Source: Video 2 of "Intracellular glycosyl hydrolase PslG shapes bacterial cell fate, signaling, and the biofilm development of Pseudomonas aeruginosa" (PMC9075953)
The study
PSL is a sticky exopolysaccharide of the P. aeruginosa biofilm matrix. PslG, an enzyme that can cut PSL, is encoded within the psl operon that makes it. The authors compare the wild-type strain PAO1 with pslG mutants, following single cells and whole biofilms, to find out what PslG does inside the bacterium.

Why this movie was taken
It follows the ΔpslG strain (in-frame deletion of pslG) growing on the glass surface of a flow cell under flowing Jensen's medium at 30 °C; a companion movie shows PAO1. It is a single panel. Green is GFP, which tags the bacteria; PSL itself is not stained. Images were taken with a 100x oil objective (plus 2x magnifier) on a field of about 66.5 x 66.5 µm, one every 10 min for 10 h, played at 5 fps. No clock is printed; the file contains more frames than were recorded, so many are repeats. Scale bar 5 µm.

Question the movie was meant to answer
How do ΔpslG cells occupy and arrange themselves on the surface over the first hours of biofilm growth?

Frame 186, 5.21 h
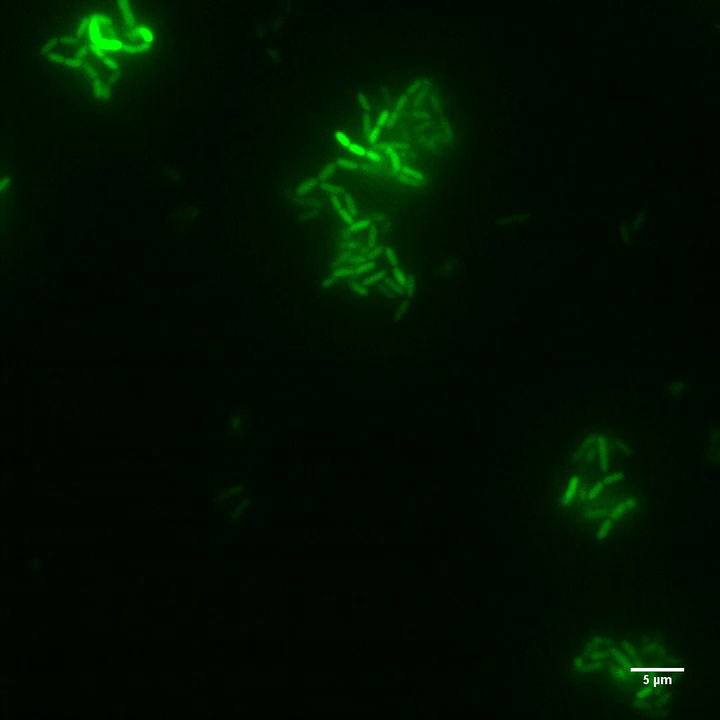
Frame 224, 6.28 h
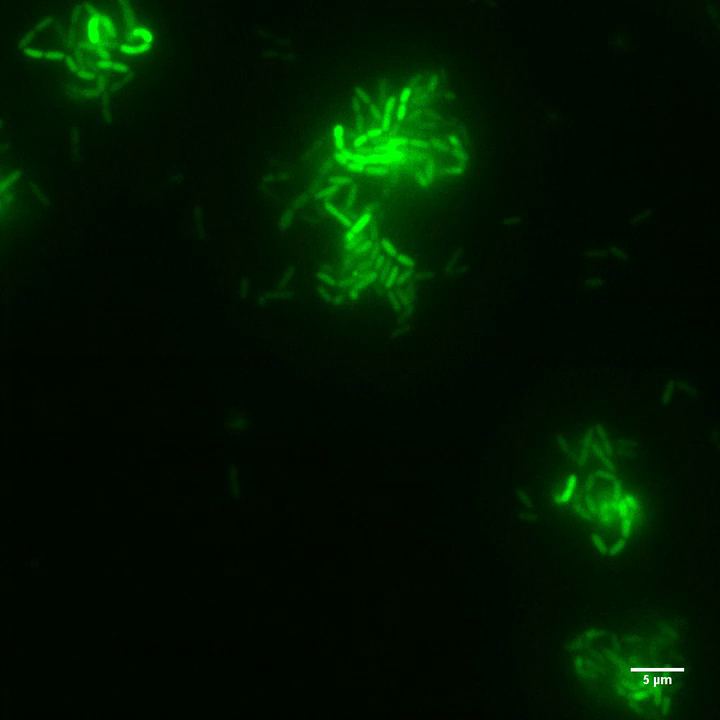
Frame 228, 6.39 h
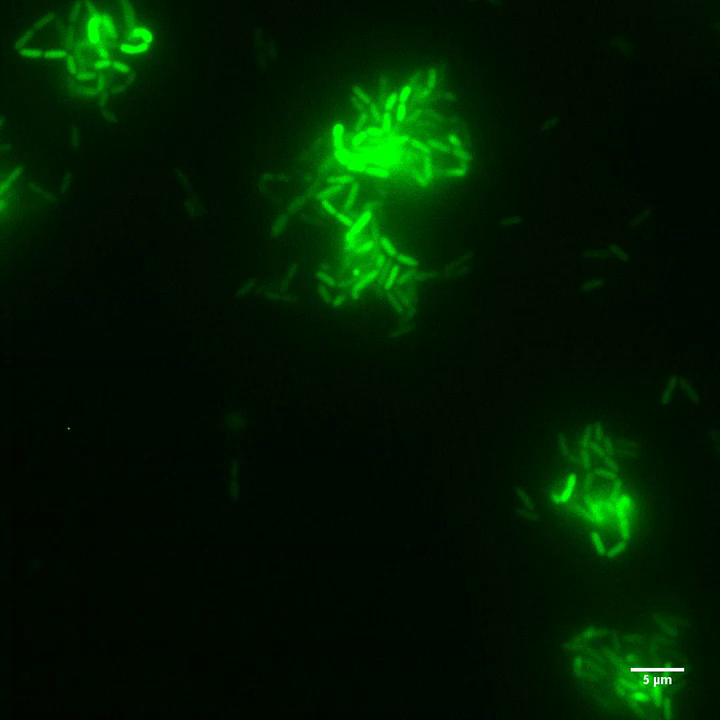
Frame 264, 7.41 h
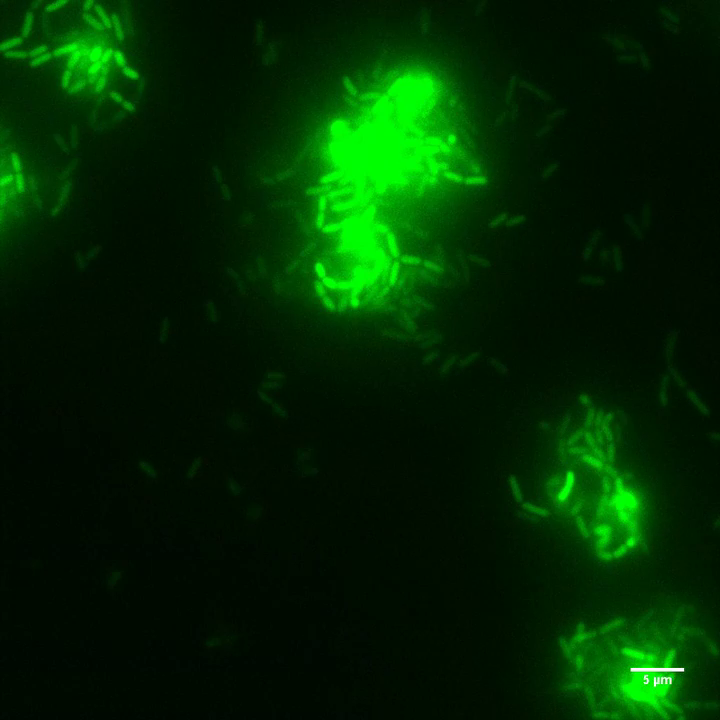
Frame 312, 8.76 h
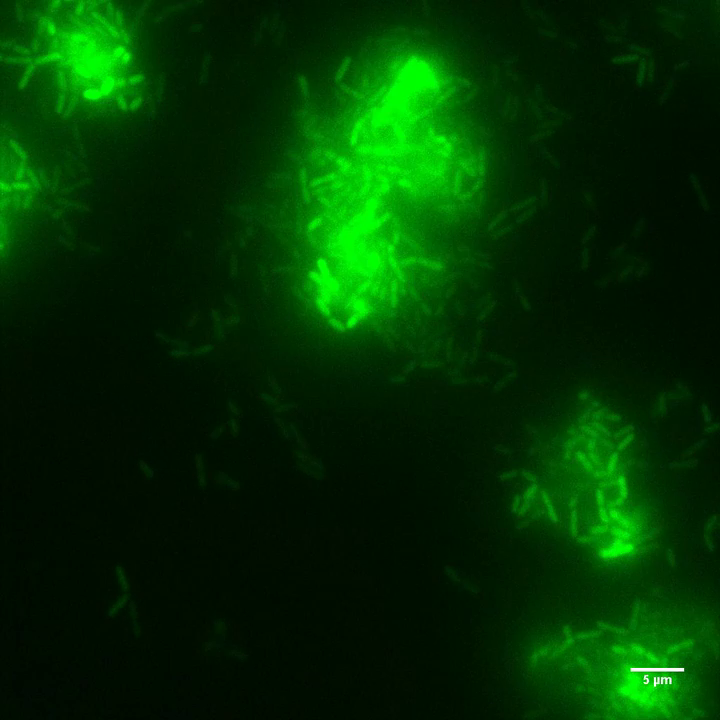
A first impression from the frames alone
Very bright, thickened cells turn into faint outlines in place before disappearing. Seen: the upper-left hook is saturated and thick from about 5 h, rounds at one end near 6.5 h, becomes a faint outline by 6.7 h and is then gone. The core's steep lead cell thickens, gains a round tip by 6.6-7.4 h, and at 7.7 h only a faint contour remains where it stood, while the left edge of the bright mass recedes as well. Two families show the same order, so chance detachment is less attractive. Known: P. aeruginosa biofilms can show rounding and explosive lysis. Inference: these cells may lose soluble GFP by lysis, possibly releasing DNA and other contents into the microcolony. Lift-off that exposes dimmer cells beneath remains possible.

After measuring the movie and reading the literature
One over-bright bacterial hook fades to a ghost
In clusters of bacteria lacking the PslG enzyme, seven very bright cells or short chains suddenly lost most of their green glow, and one of them clearly left a faint round-ended outline for a single image before vanishing, as a leaking or burst cell might.

Limits first. The field has one GFP channel, one image per 10 min, clipped brightness and no membrane or DNA dye. Lysis is inferred, and the role of pslG cannot be tested with these movies.

Seen. In three deltaPslG microcolonies I scored seven sudden losses of over-bright cells or short chains. One of seven, the upper-left hook, passes the full description. It is saturated until 6.5 h; its lower arm then dims while its tip rounds; next it is a faint outline; next it is gone. The outline shares the hook's shape (correlation 0.72, null limit 0.46), and that match vanishes in the following image (0.07). Its unsaturated round end is 1.0-1.2 um across, wider than neighbours (0.57-0.87 um), and it is neither codec residue nor general dimming.

The second family is only partly as described. The core lead cell's tip swells for about 80 min, exaggerated by clipping, but the loss is modest in bright haze (104 to 73 net) and the contour left is not separable from neighbours. The other five lose 40-85% of net signal in one step, without a demonstrable transient outline; another cell fades slowly. Early 'thickening' is mostly inseparable from saturation.

Meaning. For the hook, loss of envelope integrity with escape of GFP and a short-lived shell is the best reading (0.65). For the others it is about even with, or behind, lift-off or wash-out (lysis 0.4). Rounding and lysis with release of cytoplasmic protein are known in P. aeruginosa, as are lysis in early submerged biofilms and in Psl-rich colonies. Published explosions take seconds; a tip that swells for tens of minutes and a shell that keeps its shape do not match that tempo, but two cells at 10-min sampling cannot establish a new mode.

Control. The same test on 51 bright-loss detections in PAO1 passes six; by eye five are moving rods or chance overlap, and one is a round spot that dims in place. PAO1 has few saturated cells and its cells move, so this is a weak negative with one partial counter-example. The other three movies are bright-field.

Source paper. Text searched and figures viewed report only strongly fluorescent microcolonies. An intense membrane-dye mass in one deltaPslG cluster is compatible with debris but equally with stacked cells. What remains is a real, unreported, single clear instance of a known kind of event.

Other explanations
1) Lift-off or wash-out exposing dimmer cells: about 0.25 for the hook, about 0.5 for the other six. For: loss is complete in one or two images under flow, and 6 of 7 leave no demonstrable transient outline. Against for the hook: the exposed object is hook-shaped, round-ended and itself gone next image. A partly lifted hook caught once remains possible; no z-stack can test it.
2) Codec or camera persistence: <0.03; remnant constant over repeats, then dropped.
3) Bleaching, focus or exposure change at the event: <0.05; neighbours fall by at most about 25%. The general dimming after 9 h is unexplained.
4) Saturation bloom: probably explains most early 'thickening' and part of the core tip's growth; not the unsaturated 1.0-1.2 um disc.
5) GFP turnover in living cells: about 0.05 for the hook (fourfold or more in 10 min, then nothing); possible for the slow-fading cell (110,45).
6) Pyocin/endolysin induction is a candidate cause within lysis, untested; GFP here is described only as a tag, so brightness cannot be read as pyocin expression.

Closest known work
Nearest: PMC4834629 (opened, passages), explosive cell lysis. Same: a subset of P. aeruginosa rounds up, lyses and releases cytoplasmic fluorescent protein; doomed cells bright for a pyocin reporter. Differs: seconds timescale, cell annihilated, PAK interstitial biofilm, no pslG. 
PMC8131026 (opened, passages): holins and Lys-dependent eDNA release in submerged biofilms, at sites of cell clustering. Differs: DNA-dye readout, no pslG, no GFP ghost.
PMC2654510 (opened, passages): death and autolysis in Psl-rich flow-cell microcolonies in Jensen's medium. Differs: 2-day biofilms, static staining.
PMC6813494 (not opened, abstract start) and PMC8829089 (not opened; discussed by the source): PslG machinery and AlgL clearing periplasmic alginate; analogies only.
Left as new: one time-lapse instance of a shape-keeping, round-tipped remnant of an over-bright cell or short chain within the first 7 h in deltaPslG.

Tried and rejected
Codec ghost, drift, global dimming at the event. Shape-persistence test on all events: it detects the hook's transient outline, but went against a general claim, since 6 of 7 events are confounded by stationary neighbours or leave little. Same test in PAO1: 51 detections, median correlation 0.17, median retained net signal 2%; 6 passed, and by eye 5 are moving or departing rods or chance overlap with neighbours, and 1 is a bright round end-on spot (371,57) that dims to about 15% and persists as a small spot. So a sharp in-place dimming of a spot also occurs in PAO1 and counts against calling bright-loss specific to deltaPslG. Threshold counts: 12-15 saturated objects per image in deltaPslG at peak against 0-3 in PAO1, scale bar possibly adding one, so PAO1 hardly tests this class. The first loss detector misses the core cell and the arm, so counts are not rates.

